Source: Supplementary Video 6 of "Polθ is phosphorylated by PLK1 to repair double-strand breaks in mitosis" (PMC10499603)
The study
The authors ask where and when the DNA repair enzyme Polθ acts in human cells, how it is regulated through the cell cycle, and what it does for genome integrity.

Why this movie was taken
It shows POLQ−/− cells (no Polθ of their own; by the paper's naming RPE-1 TP53−/−, though the caption does not name the line) given back wild-type Polθ. It is the counterpart of a movie of cells given a ten-site alanine mutant. Green: GFP–Polθ. Red: mCherry–PCNA, whose changing pattern marks cell cycle phase; a letter in the frame gives the phase (S in the first and last frames). Aphidicolin, which causes replication stress, was given for 24 h and removed 3 h before filming (usual dose 1.6 µM). Single panel, live spinning-disk confocal, 40× objective, one frame every 10 min; printed clock 0 to 580 min. Scale bar probably 5 µm (the paper's general default).

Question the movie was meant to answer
How is the green Polθ signal distributed in the cells in each phase of the cell cycle, and does this change over time?

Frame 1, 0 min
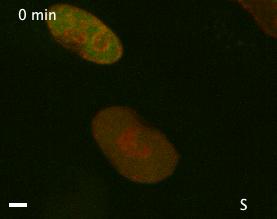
These human cells lack their own Polθ and rely on a GFP-tagged wild-type copy. Polθ is a helicase–polymerase that joins broken DNA ends by pairing short stretches of matching sequence, a backup used when homologous recombination cannot do the job. PCNA is the sliding clamp that holds replicative polymerases on DNA, so mCherry–PCNA gathers wherever DNA is being copied and thereby reports the cell's stage. Aphidicolin inhibits those polymerases. After its removal, forks can resume, but under-replicated or broken DNA may persist toward mitosis. The movie tests whether Polθ moves onto such lesions, and in which phase. The alanine-mutant counterpart suggests that phosphorylation is the control in question.

At 0 min the cells are in interphase, labelled S. The smaller nucleus concentrates PCNA in rings, probably around nucleoli, and along its rim, which fits mid-S replication of perinucleolar and peripheral chromatin. The larger nucleus has mostly diffuse PCNA with central, probably nucleolar enrichment, so its substage is less clear. Polθ is nuclear in both, patchy between the PCNA-rich regions in the smaller nucleus and faint and even in the larger, without distinct bright foci. Its unequal level probably reflects variable transgene expression. Any replication damage present is therefore not visibly concentrating Polθ yet.

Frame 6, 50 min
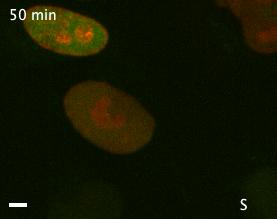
The smaller nucleus is moving through S phase, with replication apparently shifting to chromatin at or around its nucleoli. Over 50 min, PCNA clears from the fine network across the interior and gathers into two bright clusters where the perinucleolar rings were, while the nuclear rim stays marked. In other cells, peripheral PCNA marks mid S and large central PCNA foci mark late S (PMC4448323), so this fits mid-to-late S and suggests that forks are working again after aphidicolin. Clamps retained at stalled forks or repair sites could add to the clusters.

Polθ does not follow with distinct foci of its own. It stays nucleoplasmic and becomes more even as the PCNA network clears, and is only about a tenth higher inside the PCNA clusters than outside them. Active replication alone is thus not drawing most of the Polθ onto visible sites.

The larger nucleus keeps its smooth PCNA, steady central enrichment and faint, even Polθ. Without changing replication foci, its own stage cannot be read from PCNA; if the S label refers to it, it is probably near the end of S.

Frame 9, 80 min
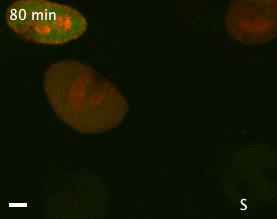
The smaller nucleus is still copying its late-replicating DNA, with PCNA held in its two perinucleolar clusters, which become more compact and contrast more sharply with the nucleoplasm. PCNA beads also stand out along the nuclear rim by 80 min, so peripheral heterochromatin is probably replicating too. Together, clusters and rim fit mid-to-late S better than a cell about to enter G2. Polθ still fills the nucleoplasm between these sites and is only slightly higher within the clusters, without bright foci. If aphidicolin left lesions here, they concentrate it at most weakly during continued synthesis.

The larger nucleus still shows no replication foci. A zone low in both PCNA and Polθ deepens on its side, between its two PCNA-enriched lobes. Loss of both proteins suggests a dent or fold in the nucleus, perhaps from cytoskeletal forces as the cell moves, rather than selective release of either protein. A slight change in focal plane could contribute.

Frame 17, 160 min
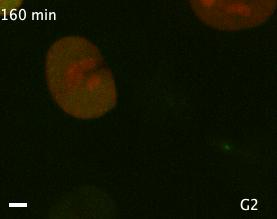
The larger cell is now in G2 according to the label, which changes at 100 min, yet its Polθ stays faint, nucleoplasmic and free of foci. Finishing replication therefore does not by itself gather Polθ at visible sites. Its smooth PCNA fits G2, and its fold deepens. The smaller nucleus still carries PCNA clusters at 120 min while leaving the field, so the label evidently follows the larger cell, which was probably at the end of S when it carried no replication foci.

A third, very dim cell probably enters mitosis. Its compact nuclear signal at 110 min gives way by 120 min to a much wider haze, as if nuclear envelope breakdown had released Polθ. Small Polθ puncta appear at once and several persist through 140 min, possibly on DNA lesions. By 150 min two faint areas suggest daughters, one of them with a punctum, and at 160 min that side holds a single, much brighter spot. It could be a persistent lesion, the midbody or an aggregate.

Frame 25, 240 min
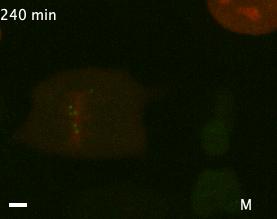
The labelled cell enters mitosis, and its Polθ gathers into foci as the nucleus opens. At 210 min the nucleus is still closed, though sharply folded, with Polθ even and free of foci. By 220 min, when the label turns to M, both proteins have spread through the cell, and about eight Polθ foci lie scattered over PCNA-enriched masses, probably condensing chromosomes. By 240 min these masses have narrowed into a band, probably the metaphase plate, with most foci lined up along it and one apart, as if they ride on congressing chromosomes.

Diluting the nuclear pool cannot create foci, so Polθ is probably binding lesions carried through S and G2, within 10 min or so of envelope breakdown. In other work, the mitotic kinase PLK1 phosphorylates Polθ and promotes its binding to TOPBP1 and recruitment to mitotic chromosomes (PMC12661054); envelope breakdown alone could also improve access.

The dim third cell did divide: two Polθ-containing daughters persist from 170 min. A bright spot lies at the edge of one at 170 and 190 min, and the other shows one at 210–230 min; both come and go, perhaps with depth, and remain unidentified. A neighbour with PCNA clusters carries a weak Polθ spot near its rim from about 180 to 220 min, so interphase is not wholly free of foci.

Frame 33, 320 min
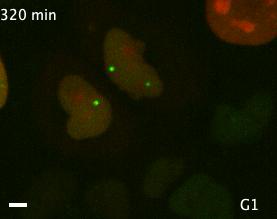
The labelled cell divides, and both daughters carry Polθ foci into G1. At 250 min, in anaphase, faint foci still lie along at least one separating chromosome mass, supporting attachment to chromosomes. At 260 min, when the label turns to G1, each daughter already holds one bright focus, which strengthens by 270 min and persists to 320 min. Mitotic foci may have merged, as broken chromosome pieces are known to be tethered in mitosis (PMC10937182). Yet each focus at 270 min holds more Polθ than all the foci seen at 240 min together, so Polθ probably also keeps accumulating, unless many mitotic foci lay outside the focal plane. One focus per daughter could mark the two halves of a shared lesion: 53BP1 bodies inherited after replication stress often form symmetrically in sisters (PMC5751214). An aggregate is not excluded. A weaker second focus appears beside one nucleus at 280 min and lies within its outline by 310 min, perhaps on a lagging fragment or micronucleus.

Polθ refills the re-forming nuclei by 260 min, before PCNA, much of which is still cytoplasmic at 260–290 min and enters as they expand and smooth. The neighbouring nucleus with PCNA clusters, possibly in S, shows no bright Polθ foci.

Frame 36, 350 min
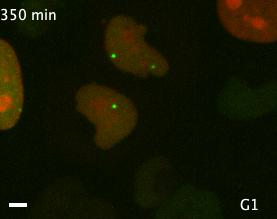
The daughters are holding their Polθ foci in G1 rather than dissolving them as mitosis ends. The same three foci, one bright in each nucleus plus the weaker one, persist through 350 min with little loss and travel with their nuclei. In the lower daughter the focus lies further inside as the nucleus spreads and reshapes, which fits attachment to chromatin. The weaker focus stays within its nuclear lobe, so a separate micronucleus now seems less likely. Lasting foci suggest slow or stalled repair, or damaged DNA held in a stable G1 compartment; a stable aggregate remains possible.

Nucleoplasmic PCNA rises while nucleoplasmic Polθ holds steady, which fits continued PCNA import and speaks against marked bleaching or loss of Polθ. No replication foci form, consistent with G1.

A nucleus with a large PCNA cluster is moving into view. It is probably the smaller S-phase nucleus, last seen at the same border near 240 min, since both proteins are at similar levels. It has only tiny, faint Polθ puncta, including one at its rim at 350 min. Polθ may therefore gather weakly during S, but far less than in these post-mitotic nuclei.

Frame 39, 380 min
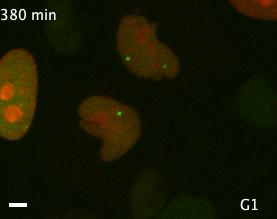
The daughters still hold their three Polθ foci deep into G1, but the amount of Polθ in them has started to fall. The bright focus near the rim of the upper nucleus loses about half its Polθ by 380 min. The other two lose about a fifth, and none disappears. The surrounding nucleoplasm keeps its Polθ, so bleaching or a cell-wide loss is unlikely; Polθ may be leaving as a lesion is repaired or becomes less accessible, though a shift in depth could add to the faster fall. Each focus keeps roughly its place within its moving nucleus, which fits a site tied to chromatin.

PCNA becomes more enriched in central patches of both daughters, probably nucleoli as in their mother. Without scattered replication foci, this does not indicate S-phase entry. A small body holding both proteins lies just outside the upper nucleus, possibly a micronucleus.

The neighbouring nucleus, now more fully in view, has two large PCNA clusters, consistent with late S. Its faint rim punctum of Polθ lasts all 30 min, so weak recruitment there is more than flicker, yet it remains far below the G1 foci.

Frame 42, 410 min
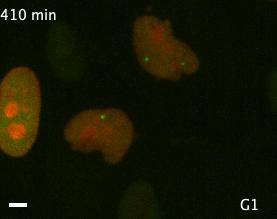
The G1 daughters now lose Polθ from all three foci, though none has disappeared. Between 380 and 410 min the focus in the lower nucleus and the weaker one in the upper nucleus each lose about a third of their Polθ, joining the upper rim focus that began fading earlier. The nucleoplasm keeps its Polθ while PCNA goes on rising, so the loss is specific to the foci rather than cell-wide, and bleaching is unlikely to explain it. Slow release as repair proceeds fits, but nothing here reports repair itself. The foci still travel with their nuclei, supporting a chromatin site.

PCNA patches sharpen, with a small one beside the weaker focus from 400 min. Without many scattered foci, these are more likely nucleolar than early replication.

The neighbouring nucleus keeps both large PCNA clusters, so late S probably continues. Its rim punctum of Polθ is no longer distinct at 390 min, when another appears briefly beside a cluster. Any recruitment there is thus weak and short-lived, unlike the foci inherited through mitosis.

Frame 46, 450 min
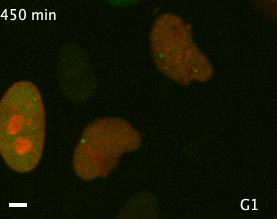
The daughters are still in G1 and keep all three Polθ foci, which go on fading. Each loses roughly a third of its Polθ between 410 and 450 min, so the sisters release it at similar rates and only about a quarter of the early G1 signal is left. The nucleoplasm around them holds its Polθ while PCNA continues to rise. As the lower nucleus turns and reshapes, its focus travels round with it and ends at the nuclear edge, beside an indentation. This fits damaged chromatin near the envelope, and its deeper position earlier may partly have reflected the nucleus's orientation.

PCNA's central patches weaken, and the upper nucleus looks finely grained from about 430 min. This could be an early step toward replication, but distinct foci are lacking.

The neighbour remains probably in late S with its PCNA clusters. A faint Polθ punctum near its rim persists from 420 to 450 min, with another beside the clusters at 430 min. Weak S-phase recruitment is therefore more lasting than I suggested.

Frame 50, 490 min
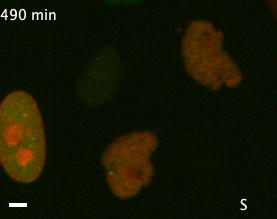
The daughters now enter S phase by the authors' label, which changes at 460 min, with only about a quarter of their early G1 focal Polθ left. PCNA becomes finely grained in both nuclei, the lower one from 460 min, supporting my suspicion at 450 min; this fits many small early-replication sites, although discrete foci are hard to resolve. G1 lasted only about 200 min. In other work, cells lacking p53 can enter S with unresolved lesions (PMC5751214), which may apply if this is the RPE-1 TP53−/− line.

In the upper nucleus both foci fade further, until only a trace of the rim focus remains at 490 min. The lower nucleus keeps its focus, dimmer by about 30%, at an indentation that deepens by 480 min. The last of the Polθ thus leaves at somewhat different times in the sisters. Because most was lost before the label changed, replication is not needed to start the release. Depth shifts could contribute to the final steps.

The neighbour, still with late-S PCNA clusters, shows a few faint Polθ puncta beside them at 490 min.

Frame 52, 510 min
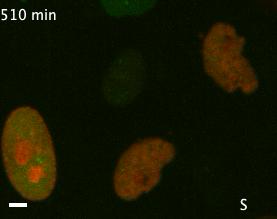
The lower daughter now gives up the last of its focal Polθ early in S phase. Its focus is still small and distinct at the nuclear edge at 500 min, but only a trace is left in that place at 510 min. The indentation beside it flattens over the same time, so tilt out of the focal plane may hasten the disappearance; the step nevertheless continues the steady decline seen since G1, as if the site is shedding its remaining Polθ, perhaps after repair. The upper daughter, which lost its foci earlier, regains none. Both nuclei keep finely grained PCNA, compatible with early S, so starting replication does not visibly draw Polθ back.

The neighbour, still probably in late S, differs: a small group of Polθ puncta persists beside its PCNA clusters from 490 to 510 min, ending with one brighter spot. Polθ there lies next to the bulk of replicating heterochromatin rather than filling it, perhaps at a few stalled or broken forks left after aphidicolin. S-phase recruitment in this cell is therefore weak but sustained.

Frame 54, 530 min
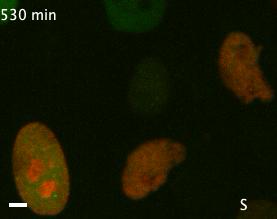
The late-S neighbour keeps recruiting small amounts of Polθ beside its replicating heterochromatin, but the sites change. The brighter spot between its two PCNA clusters weakens by 520 min and is only a faint trace at 530 min, while another punctum becomes distinct on the far side of the lower cluster at 520 min and persists. So the zone next to late-replicating chromatin keeps Polθ for long periods, though single sites may hold it for only tens of minutes. That suggests brief engagement at individual stalled or broken forks, although sites moving in depth could look similar. Both PCNA clusters remain, so replication there is probably unfinished.

The daughters stay in S by the label and regain no Polθ foci. The lost focus of the lower nucleus stays absent for three frames as the nucleus moves and reshapes, making release or repair somewhat likelier than a brief shift out of focus. A Polθ-rich, PCNA-poor nucleus entering the field also lacks clear foci, so abundant Polθ alone does not make them.

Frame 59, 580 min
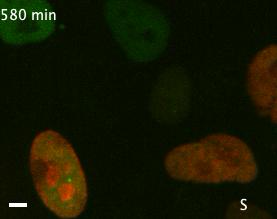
The neighbour is still recruiting Polθ at shifting sites beside its PCNA clusters. The punctum on the far side of the lower cluster is lost after 530 min, only weak ones appear by 550 min, and none is distinct at 560 min. A brighter focus then appears between the clusters at 570 min and persists to 580 min. This supports brief Polθ engagement at individual damaged forks, though depth shifts could mimic turnover. Both PCNA clusters remain but are shrinking, to little more than half their 530 min area, so late replication is probably ending and the cell may be nearing G2. The zone poor in both proteins beside the upper cluster deepens, suggesting a dent rather than selective release; it could also take part of the nucleus out of the plane.

The lower daughter elongates and broadens, with grainy PCNA, and stays in S by the label without regaining a bright focus; faint specks at 570 min are near noise. The Polθ-rich nuclei also lack clear foci, though a small Polθ spot lies outside one, perhaps a micronucleus or aggregate. Overall, Polθ is mostly diffuse in interphase; its strongest foci trace back to mitosis, lost about three quarters of their Polθ during G1 and vanished early in S.

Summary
Polθ joins broken DNA ends, and PCNA reports replication. At 0 min, 3 h after aphidicolin removal, the followed cell was labelled S and held faint, even nuclear Polθ. It stayed free of foci through G2 (label from 100 min) until 210 min. By 220 min the nuclear envelope had broken down and about eight Polθ foci lay on the probable chromosomes, lining up on the metaphase plate by 240 min; in anaphase, at 250 min, some followed a separating chromosome mass. This fits mitotic recruitment to lesions left by incomplete replication, probably helped by PLK1 phosphorylation, known from other work (PMC12661054). From 260 min each G1 daughter carried one bright focus, with a weaker one in the upper daughter from 280 min. These travelled with their nuclei, faded from about 360 min and had lost roughly three quarters of their Polθ when S was labelled at 460 min, while nucleoplasmic Polθ stayed level. The upper daughter kept only a trace by 490 min and the lower by 510 min. A neighbour, probably in late S, formed only small, shifting Polθ puncta beside PCNA clusters.

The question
The movie answers this clearly for one followed lineage, but only partly for cells in general. Polθ is diffuse in the nucleus in late S and G2 (0–210 min), gathers into several foci in mitosis (220–250 min), persists as one or two fading foci per nucleus through G1 (260–450 min), and becomes diffuse again in early S (from about 510 min). A dim third cell also formed Polθ puncta in mitosis (120–140 min), and its daughters showed bright spots. Interphase is not uniformly free of foci: the probable late-S neighbour has weak puncta, clearest at 490–530 and 570–580 min. In the counterpart (Video 4), a ten-alanine-mutant cell had foci in S and early G2, but none bright in mitosis or G1, although its daughters held a similar amount of nuclear Polθ. This single-cell comparison supports phosphorylation controlling the mitotic and G1 foci, not those in S. Without a DNA or damage marker, the movie cannot prove that foci are lesions or that their loss means repair.

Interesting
First, the G1 foci faded with the same time course in both sisters, mostly before S entry about 200 min after division. In Video 5, BRCA2−/− cells blocked in G1 by palbociclib also lost nearly all their Polθ bodies within about 170 min of division, so replication is not required for release. In contrast, 53BP1 bodies after replication stress mostly dissolve in early S (PMC5751214). The timing is secure; repair as the cause is a guess. Test: follow Polθ and 53BP1 in the same sisters, with and without a Polθ inhibitor.

Second, the neighbour kept two large PCNA clusters from about 350 to 580 min, shrinking near the end, while nearby Polθ puncta changed sites. It is probably the nucleus seen in S at 0 min, which would mean very slow completion of late replication after stress. Persistence is clear, identity likely, cause a guess. Test: a wider field, EdU pulses and H3K9me3 staining, with and without aphidicolin.

Third, both daughters had lobed, indented nuclei, and a small body containing PCNA and Polθ stayed near the upper one from about 350 to 520 min. Lobed daughters also appear in the wild-type (Video 2) and alanine-mutant (Video 4) movies, so the shape is not specific to this rescue; missegregated DNA or faulty envelope reassembly could explain it. The body may be a micronucleus. Test: film histone and lamin markers, comparing Polθ-deficient and untreated cells.

